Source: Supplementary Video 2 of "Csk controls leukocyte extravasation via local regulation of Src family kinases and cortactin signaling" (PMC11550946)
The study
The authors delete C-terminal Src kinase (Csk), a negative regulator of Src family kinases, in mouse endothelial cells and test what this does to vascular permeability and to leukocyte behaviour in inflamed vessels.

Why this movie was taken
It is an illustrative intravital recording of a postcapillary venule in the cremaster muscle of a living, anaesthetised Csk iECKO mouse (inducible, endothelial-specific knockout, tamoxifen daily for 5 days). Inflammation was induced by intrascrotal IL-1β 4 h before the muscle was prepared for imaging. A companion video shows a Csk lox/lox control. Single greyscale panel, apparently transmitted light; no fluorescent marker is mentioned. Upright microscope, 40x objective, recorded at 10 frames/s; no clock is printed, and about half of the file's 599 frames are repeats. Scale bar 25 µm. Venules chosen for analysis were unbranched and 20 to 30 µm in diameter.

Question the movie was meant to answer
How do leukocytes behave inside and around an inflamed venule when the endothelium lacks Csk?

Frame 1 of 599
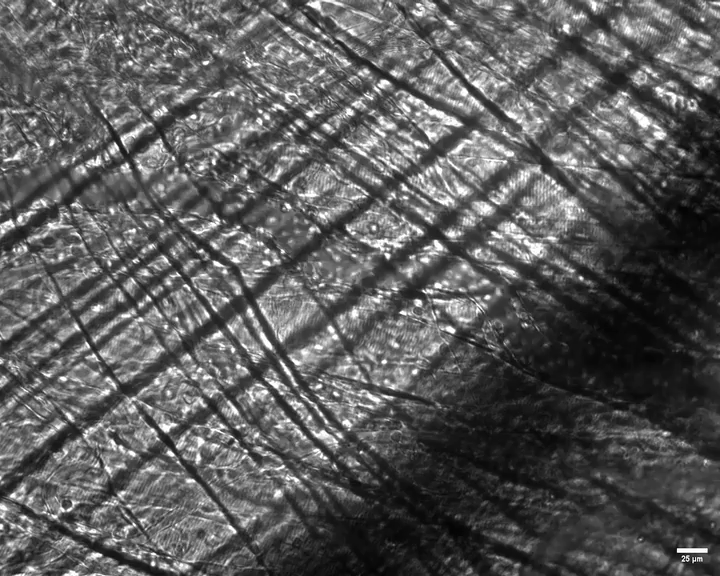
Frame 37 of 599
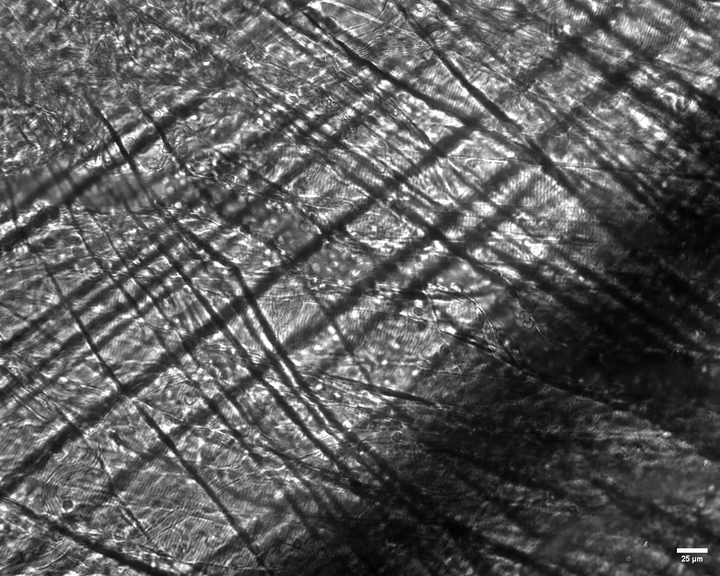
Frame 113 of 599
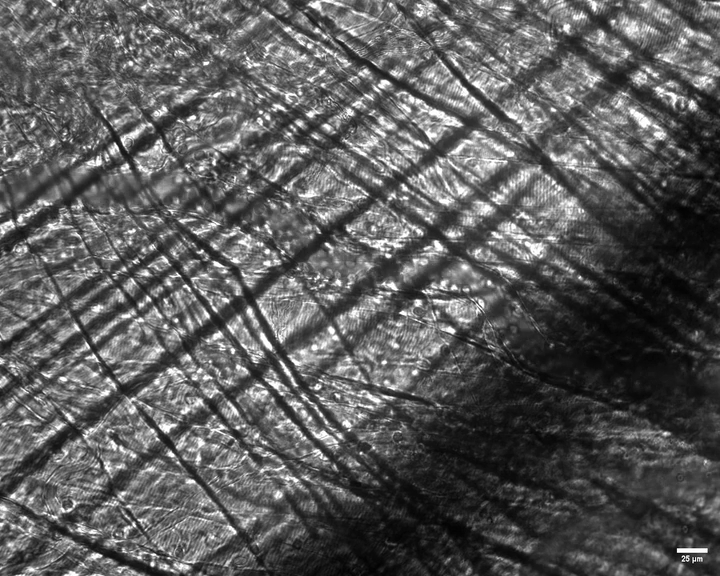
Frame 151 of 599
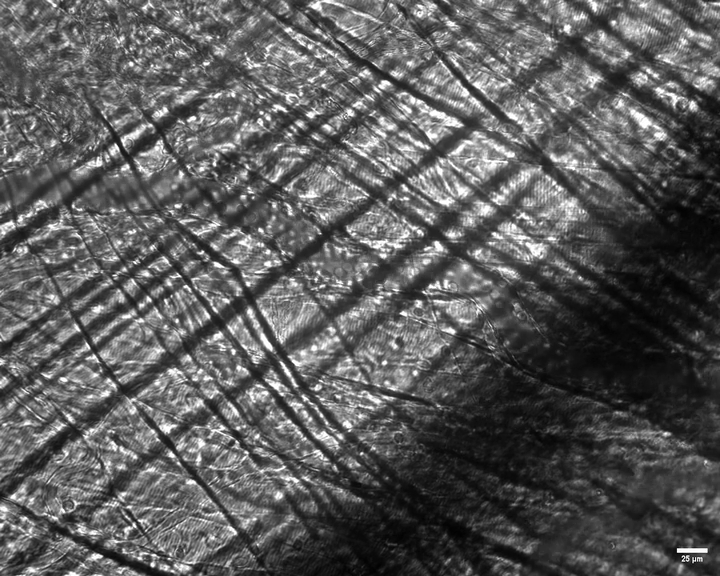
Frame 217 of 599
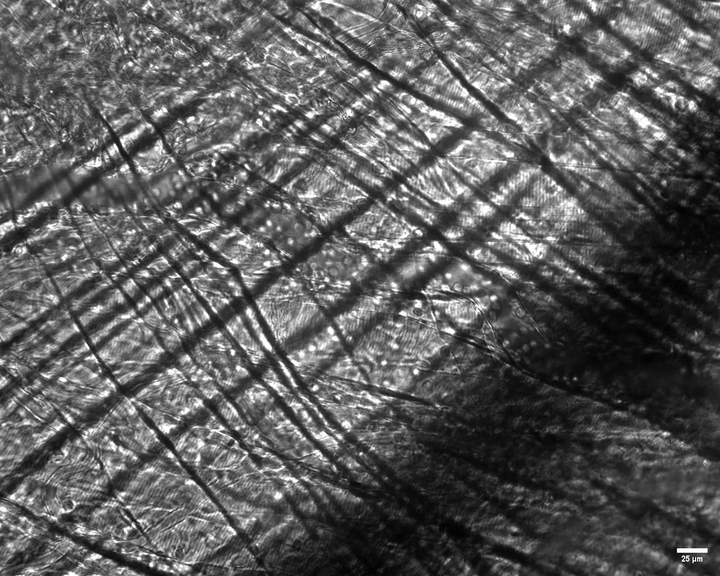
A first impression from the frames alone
An IL-1β-inflamed, Csk-deficient venule sustains dense rolling but shows no lasting adherent leukocyte. Frames: round cells keep replacing one another along the wall from start to end, and no luminal cell that could be followed stays throughout. Established: 4 h of IL-1β normally induces integrin ligands and chemokines as well as selectins, so some firm adhesion is expected. My notes on the companion control describe several cells that stay or creep. Inference: the step from rolling to arrest may be inefficient here. That is not the simplest expectation if more active Src family kinases strengthened signalling downstream of ICAM-1. High shear, fewer available integrin ligands or chance vessel choice could also explain it. This is one vessel, and muscle fibres hide parts of the wall.

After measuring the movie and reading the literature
Dense rolling, few clearly stuck white cells
In this one inflamed vessel many white blood cells roll along the wall and none could be proven to stay, but absence could be tested properly on only two of seven stretches, and the study's counts over many vessels show more sticking without Csk, not less.

The first reader saw two things in this Csk-deficient, IL-1beta-inflamed venule: continuous dense rolling, and no leukocyte that stays. They inferred that the step from rolling to arrest may be inefficient. The second point comes with a limit that must be stated first: absence could be tested on only two of seven clear stretches. When I planted a real leukocyte image for 300 frames at 56 places, my detector found 44. On two stretches it found 16 of 16 and the unaltered movie held none. On the other five it found 28 of 40, and the unaltered movie gave 13 long events that could be traffic or cells.

The rolling is real: 31-43 streaks per line on six lines, 1.3-1.95 um per frame. There are no exact repeated frames, and a rhythm near 0.25 cycles per frame suits breathing if the clip runs at 10 frames/s (inference).

By eye I found no unambiguous lasting luminal cell and up to three candidates, at the lower wall or half under a fibre, where the view is poorest. One leukocyte slowed from 1.89 to 0.11 px/frame, sat for about 30 frames, then rolled on. Two other automatic measures scored many things as staying, but they also fire on fixed background.

The other clips, one vessel per genotype, were scored by eye. The control has some 8-10 cells fixed on the lower wall and few rollers. The cortactin-null/Csk-deficient clip resembles the main movie. The cortactin-null control has slow or staying cells. The two-against-two split is tempting but is four illustrative vessels.

The paper contradicts the inference. Over 43 knockout and 57 control vessels, adhesion is 20% higher and rolling 14% slower without Csk. In the cortactin-null pair, 42 against 77 vessels, adhesion does not differ (Fig 6D). ICAM-1 gathers more around neutrophils on Csk-deleted endothelium.

A discrepancy remains against my reading. Plotted knockout vessels have about ten or more adherent cells per 10^4 um2; this clip shows at most three candidates over a larger area. Missed cells in clear stretches cannot explain that alone; hidden wall, a looser criterion or an atypical vessel must contribute. Vessel choice plus poor visibility is about 85% likely, faster flow about 10%, a Csk-specific arrest defect about 5%. The cause is untested in the clip.

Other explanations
1. Csk loss impairs rolling-to-arrest (reader's inference), about 5%. For: the two Csk iECKO clips are rolling-rich and adhesion-poor, the two Csk lox clips rolling-poor with staying cells. Against: vessel counts go the other way in vivo and in vitro; in the cortactin-null pair adhesion is not different, 42 vs 77 vessels (Fig 6D); ICAM-1 around neutrophils is more than 50% higher on Csk-deleted endothelium. Test needed, not runnable here: blind scoring of many vessels matched for shear with ligand staining.
2. Faster flow in this vessel, about 10%. For: 13-20 um/s rolling (if 10 frames/s) against a KO range of about 4-15. Against: mean flow velocity and shear do not differ by genotype; shear of this vessel unknown.
3. Clip too short to show adhesion: unlikely; the control shows full-length adherence over the same 599 frames.
4. Repeated frames: exact repeats excluded, 0 of 598.

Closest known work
Nearest: PMC11550946 (source, opened): same clip, model and readouts; adhesion is MORE, not less, without endothelial Csk; nothing is left as new except a note that the illustrative clip looks adhesion-poor against Fig 3B. PMC13043941 (passages opened): same IL-1beta 4 h cremaster assay; endothelial plakoglobin loss lowers transmigration with rolling flux fraction and adhesion unchanged; other gene. PMC5098908 (passages opened): endothelial CD95L loss lowers rolling flux fraction and adherent cells in TNF venules; a genuine endothelial adhesion defect, other gene and stimulus. PMC3203087 (passages opened): ICAM-1, RAGE and beta2-integrin dependence of cremaster adhesion; other stimuli. PMC8417109 (Rap1/Riam/talin1, leukocyte side; abstract only, not opened).

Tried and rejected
Residence events from 31-frame running medians: 149 events, fibre edges and drift included; rejected. Patch-correlation dwell: fixed background scores as staying; rejected, although it is smooth for the clear adherent cells of Video 1. Kymograph residence with planted cells: works on 2 of 7 stretches only, and the 13 unplanted events elsewhere were not resolved into cells or traffic. A spot at (270,222) that seemed to stay was successive rollers in a bright gap between fibres. Lag-correlation velocity failed for Videos 1 and 3; replaced by a slope scan, still weak for those (scores 1.6-2.9). A check registered the main movie but stopped before the others, which were registered later. Interstitial cell motion as a clock: no usable calibration.

